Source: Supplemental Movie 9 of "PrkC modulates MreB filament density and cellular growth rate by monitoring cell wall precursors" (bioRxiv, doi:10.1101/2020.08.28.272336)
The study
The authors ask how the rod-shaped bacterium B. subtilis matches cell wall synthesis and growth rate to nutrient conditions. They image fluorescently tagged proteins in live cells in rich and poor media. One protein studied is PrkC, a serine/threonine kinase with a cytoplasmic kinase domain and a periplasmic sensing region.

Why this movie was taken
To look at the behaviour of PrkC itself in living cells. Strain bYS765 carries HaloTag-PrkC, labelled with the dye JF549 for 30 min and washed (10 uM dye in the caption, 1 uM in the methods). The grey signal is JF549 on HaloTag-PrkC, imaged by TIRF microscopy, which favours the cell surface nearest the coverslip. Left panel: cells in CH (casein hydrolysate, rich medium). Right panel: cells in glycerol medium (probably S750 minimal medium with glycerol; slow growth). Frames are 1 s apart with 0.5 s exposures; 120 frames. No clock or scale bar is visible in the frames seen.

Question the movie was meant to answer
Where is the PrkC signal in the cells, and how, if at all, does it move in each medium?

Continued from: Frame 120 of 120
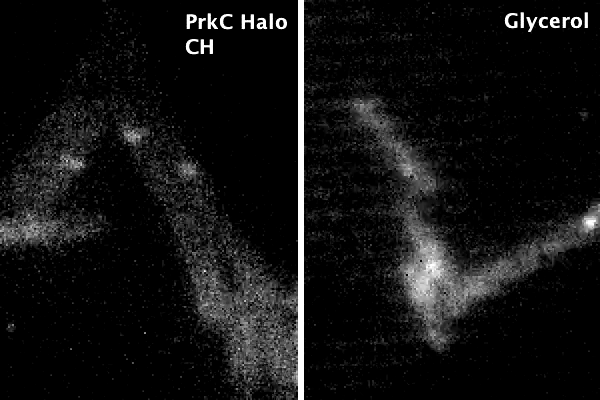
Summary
PrkC is a membrane kinase whose external domains bind wall fragments in other work; lipid II binding is known from related kinases and proposed for PrkC (PMC5786024). Here it forms a membrane-wide pool, probably diffusing, with a minority held in foci. In CH, the two broad bodies are side-by-side cells (clear on the right, probable on the left), and three sites stay occupied from 0 to 119 s: near the top of the right-hand pair's inner cell, in the left pair's inner cell, and in the short cell, the last two varying in brightness. Other CH foci appear, hold for seconds and fade; one midway across the right-hand pair's outer cell stays put for about 12 s (50–62 s). Several drift lengthwise, one apparently reversing at 67–70 s; one moves crosswise (78–83 s). In glycerol, PrkC is mainly diffuse, with mostly brief foci and one hold of about 8 s (12–20 s). The CH haze halves by 119 s, probably through bleaching, while the glycerol haze rises by about a third as off-cell spots become more frequent, so added dye or settling cells probably contribute.

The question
The movie answers partly. Location is fairly clear: PrkC lies along the cell surface in both media, diffuse with scattered foci (frames 1, 25, 79, 120). Visible gaps between cells are dim, but the free pole of the upper glycerol cell stays somewhat brighter. Elsewhere PrkC has been seen at septa and poles (PMC5786024). Foci are static, intermittent or locally shifting, and none crosses a cell steadily. The anchored CH focus moves by no more than a small fraction of a cell width in 119 s, and the hold at frames 50–63 is static too, whereas tagged MreB in a companion movie covers most of a cell width in about 30 s. The one crosswise move (frames 79–84) averages about 100 nm/s, roughly three times the MreB speed in other work (PMC7468405), so it is poor evidence for Rod-complex travel; rare or short rides are not excluded. Long holds are clearer in CH, but few cells, stuck dye (an off-cell glycerol spot stays for about 14 s, frames 86–100) and display differences prevent a nutrient conclusion. Diffusion itself is inferred from blur and irregular displacement.

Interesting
1. Three CH sites stay occupied across the movie, suggesting PrkC clusters or repeated capture by wall material or a static partner. Confidence in their persistence is high, but in its cause low: an off-cell CH speck also keeps one position for most of the movie, with gaps. Test PASTA-deleted PrkC, a no-Halo control, and whether sites move with wall growth.

2. Foci recur in one region of the right-hand pair's outer cell (frames 1, 25, 37–46, 50–63, 120) and far along the right-hand glycerol cell (frames 25, 120). This could mean local capture zones; confidence is low, since chance or dye-binding spots could do the same. Compare recurrence with simulations and with labelled lipid II or new wall.

3. PrkC moves mostly lengthwise, in fast irregular steps, and once crosswise. Confidence that this is diffusion is moderate, as replacement could mimic motion. Labelling was dense, so a focus may hold several molecules. Sparse labelling, faster imaging and two-colour tracking with MreB, with and without Rod-complex arrest, would distinguish these.

